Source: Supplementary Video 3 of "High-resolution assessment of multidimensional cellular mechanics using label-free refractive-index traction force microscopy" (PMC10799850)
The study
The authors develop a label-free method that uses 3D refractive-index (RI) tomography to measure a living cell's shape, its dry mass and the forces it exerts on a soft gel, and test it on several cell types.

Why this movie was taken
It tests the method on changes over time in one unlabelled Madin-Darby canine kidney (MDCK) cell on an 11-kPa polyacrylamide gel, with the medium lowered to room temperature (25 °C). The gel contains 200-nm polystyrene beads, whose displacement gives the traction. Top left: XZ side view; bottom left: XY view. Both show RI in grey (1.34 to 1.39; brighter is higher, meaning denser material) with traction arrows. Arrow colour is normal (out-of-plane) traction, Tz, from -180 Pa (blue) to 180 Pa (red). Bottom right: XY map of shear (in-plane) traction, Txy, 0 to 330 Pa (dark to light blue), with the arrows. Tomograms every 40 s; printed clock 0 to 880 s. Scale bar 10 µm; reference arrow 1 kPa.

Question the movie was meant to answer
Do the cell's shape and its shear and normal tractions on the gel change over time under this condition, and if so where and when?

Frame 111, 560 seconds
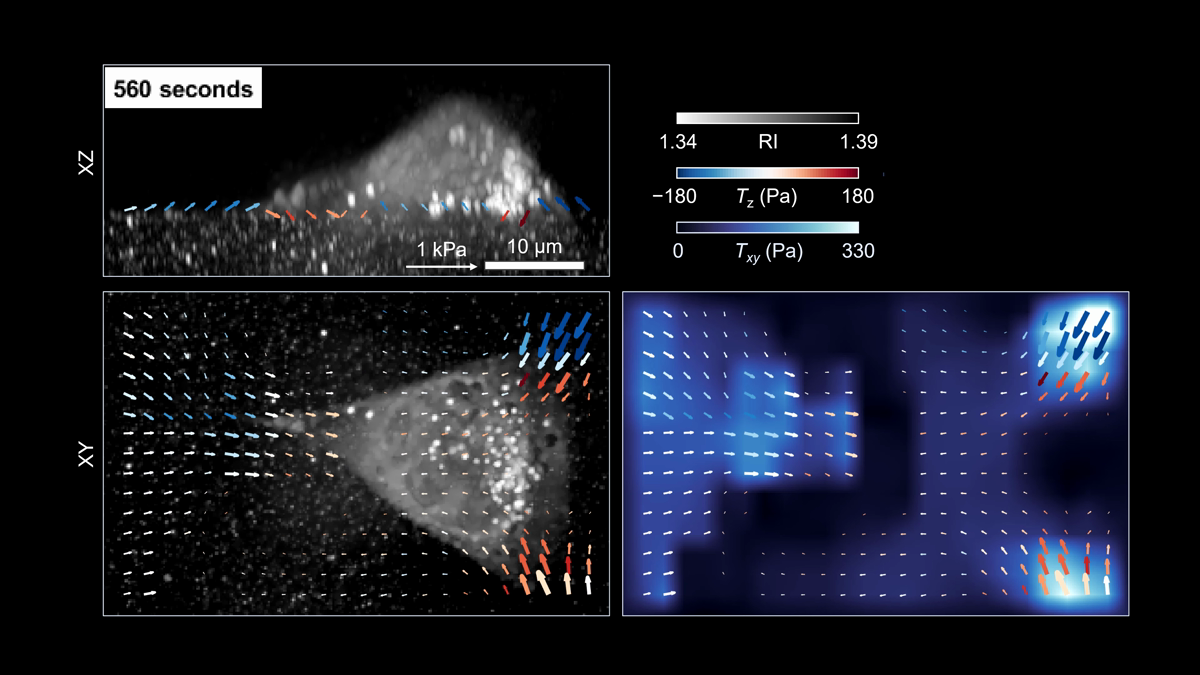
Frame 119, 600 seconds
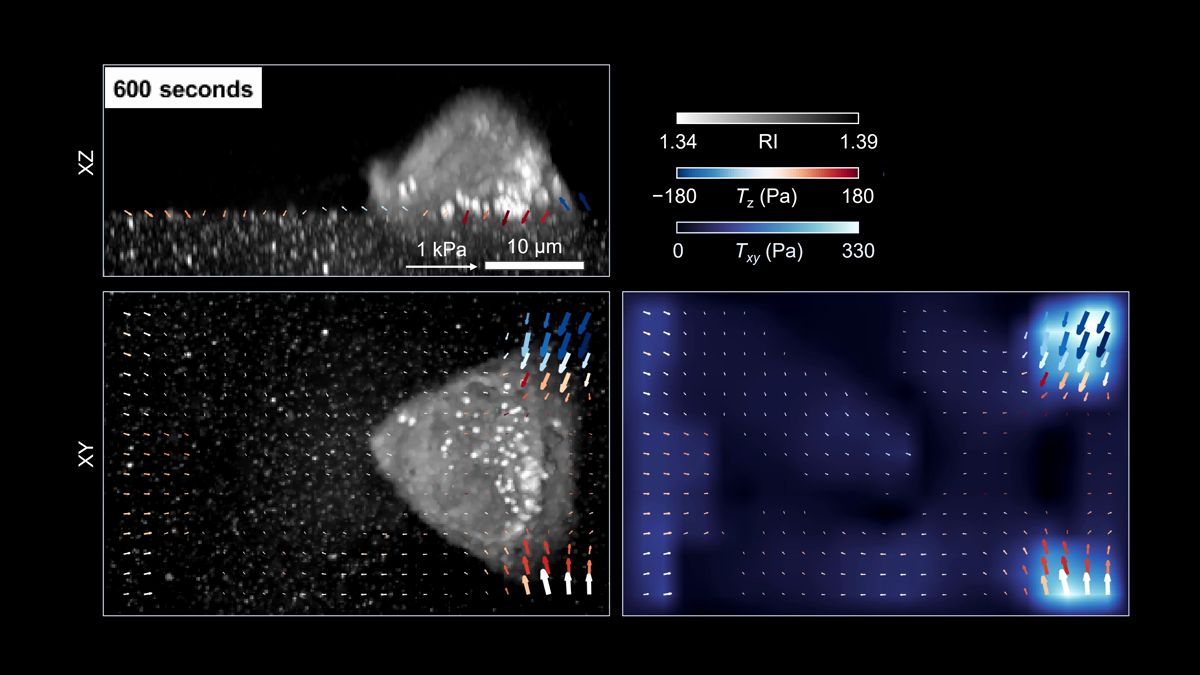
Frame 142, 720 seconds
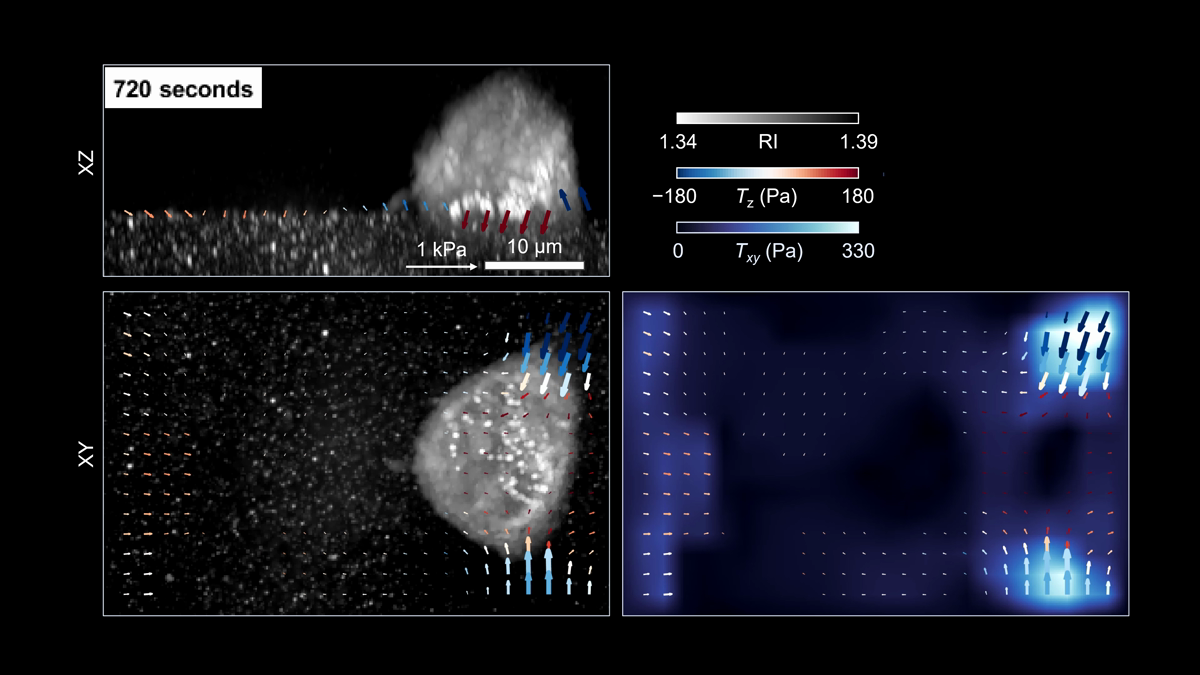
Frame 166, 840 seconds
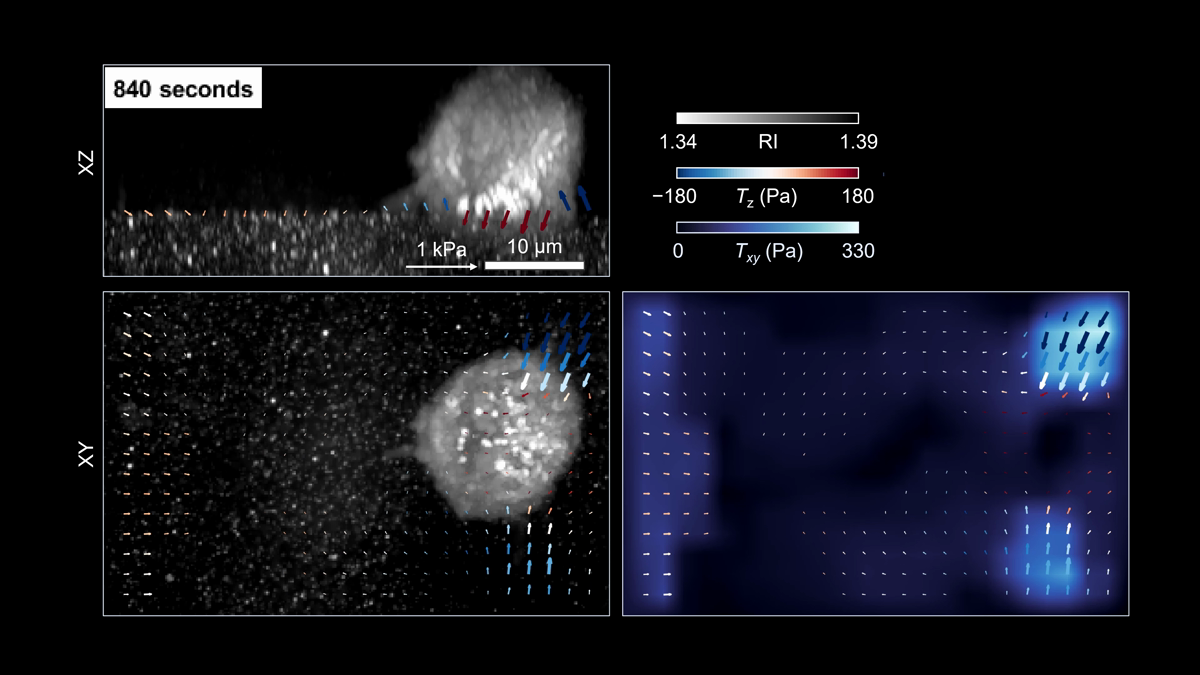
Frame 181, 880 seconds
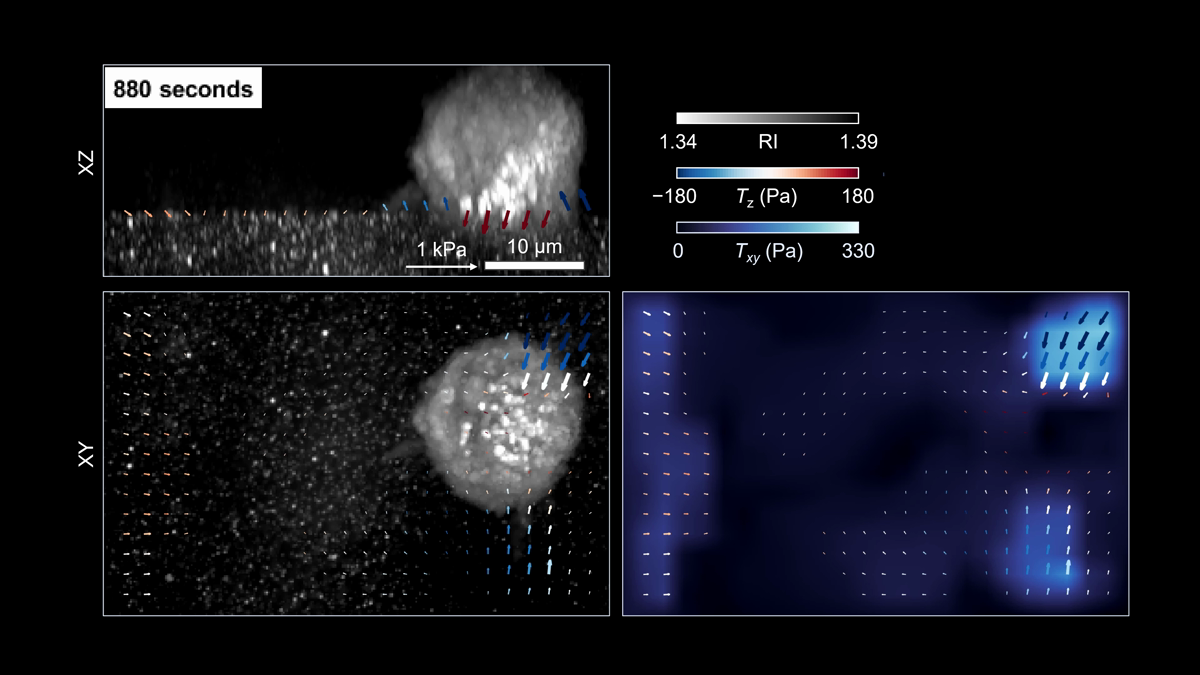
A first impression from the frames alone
The lower corner's switch from downward to upward traction may be the same travelling force pair seen at the tail, entering the field as the corner peels. Frames: this corner is mainly downward until about 640 s, mixed at 680 s and mainly upward by 720 s, while its edge moves inward and shear later falls. Inference: it may always have had an upward outer lobe beyond the field, which entered view as the anchor moved in. The earlier reading of a local sign reversal would then be wrong, and both failing anchors would share one mechanical sequence. The upper corner pulls upward for most of the movie without letting go, so upward pull alone does not predict release.

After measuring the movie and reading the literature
Cell corner's downward push becomes upward pull
In one rounding kidney cell, one corner changed from pushing down on its gel to pulling up, and the push weakened before the visible edge drew back, so a force pattern simply carried inward with that edge does not fit the whole change.

The tests that would settle this could not be run: the movie holds one cell, its field is cropped, and 0 of 4 other movies show a comparable detachment.

The switch itself is seen. At the lower corner of this rounding MDCK cell, 3 of 3 outer arrow rows go from about 160 Pa downward at 0 s to -86, -85 and -59 Pa (upward) at 720 s. The first reader proposed that an upward lobe, always present beyond the frame, came into view as the corner peeled. The late phase fits: the zero line lies within 1.4 um of the edge in 6 of 6 images from 680 s. The view is also cut off close to this corner.

A pattern fixed to the edge does not fit the early phase. Before 640 s, with the measured edge within a 0.8 um range, 2 of 3 outer rows weaken, unevenly and mostly after 440 s; the third shows no clear trend. Profiles against edge distance do not collapse. At the upper corner the zero line moves inward about 3.7 um by 800 s, and row 353 goes from +70 to -169 Pa, without release and beside an edge that shows no clear inward motion. That is 1 of 3 anchors. At the tail (1 of 3) the zero line loosely follows the tip (r 0.82, offsets up to 4 um). At the lower corner (1 of 3) the sign flips only once the edge moves.

Several measurements weaken this reading. Edges were read at column 507, traction at columns further right, where arrows hide the outline. The edge lists behind checks were smoothed by hand. Upper-edge readings further right are noisy and drift outward. The p values ignore autocorrelation. By eye, Fig. 4b agrees that the lower tip was nearly still until 600 s. A toy inversion disfavours an equal lobe 2-4 um outside the tip but allows one at 8 um, so a distant or weak hidden lobe is not excluded. Border error in a regularised inversion with 11.7 um windows also remains.

I favour weakening or an inward slide first, then retraction with the pair (about 55%). Rounding as the cause is untested. The source reports the up-outside, down-inside pattern and the tail's release; related patterns are known. What is left is the time course of one corner in one cell.

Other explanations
1. Framing alone: a pair fixed to the edge enters view as the edge retreats (about 20%). For: cut-off view (last row about 1.6 um outside the edge, about 4.2 um at the upper corner); tracking after 680 s; tail zero line follows its tip (r 0.82). Against: weakening before retraction; profiles against edge distance do not collapse (about 1.6 um outside the edge: 132, 118, 71, 18 Pa over successive epochs); the upper corner. The tail offsets range from -4.1 to +3.2 um and tip detection is poor at the start and end, so the tail supports it only loosely. Toy inversion with equal lobes and 11.7 um averaging: last row -48, -26, -5 and +30 Pa for lobes 2, 4, 6 and 8 um outside the tip; without averaging -226, -104, +99, +161. So a near, equal lobe is disfavoured before 500 s, but a distant or weak one is not excluded.

2. Inversion error near the field border (about 20%). For: truncated field, 11.7 um windows on a 2 um grid, total-variation regularisation, blocky maps. Against: the change reaches rows 2-3 from the border. Not tested on raw data.

3. Global offset or axial drift (about 5%). Against: inner rows stay downward while outer rows turn up; few far-field arrows are drawn (0-4 per region) and show no steady drift, a weak test.

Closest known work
Nearest: PMC10799850 (source, opened): same pair at cell ends and a rear release in this very cell. Left as new: only the time course at this one corner.
PMC5056408 (opened, keyword passages): spreading MCF10A cells pull up at the leading edge and tend to push down towards the centre; no detachment sequence in those passages. It cites Legant 2013 (rotational moments) and Hur 2009, neither of which I opened.
PMC3762859 (opened, keyword passages): migrating amoeboid cells pull up at front and back and push down under the centre; no corner peeling in those passages.
PMC11217342 (not opened; abstract only): adhesions slide centripetally and disassemble after a traction rise; no normal traction in the part seen.
PMC12494029 and PMC8042066 (not opened; abstracts only): traction before adhesion disassembly; fast 3D traction.

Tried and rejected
Full-grid sampling at rounded positions missed many arrows; tails located from the data were used instead. A first colour-bar reading hit the wrong pixels, corrected in a check. Simple cell thresholding took in gel haze and arrows; arrow masking still fails near columns 517-547, so column 507 was used. Profile collapse failed. Video 2 gave no traction map and no clearly wider view. The tail-tip fit is poor at 0-40 s and 560 s. Corrected since the first submission: the edge range is 571-579 px, there were eight searches rather than ten, row 534 at 840 s is about zero rather than upward, and a zero line moving ahead of the edge is no longer claimed for the lower corner. No tool calls remained, so these corrections use existing outputs only.

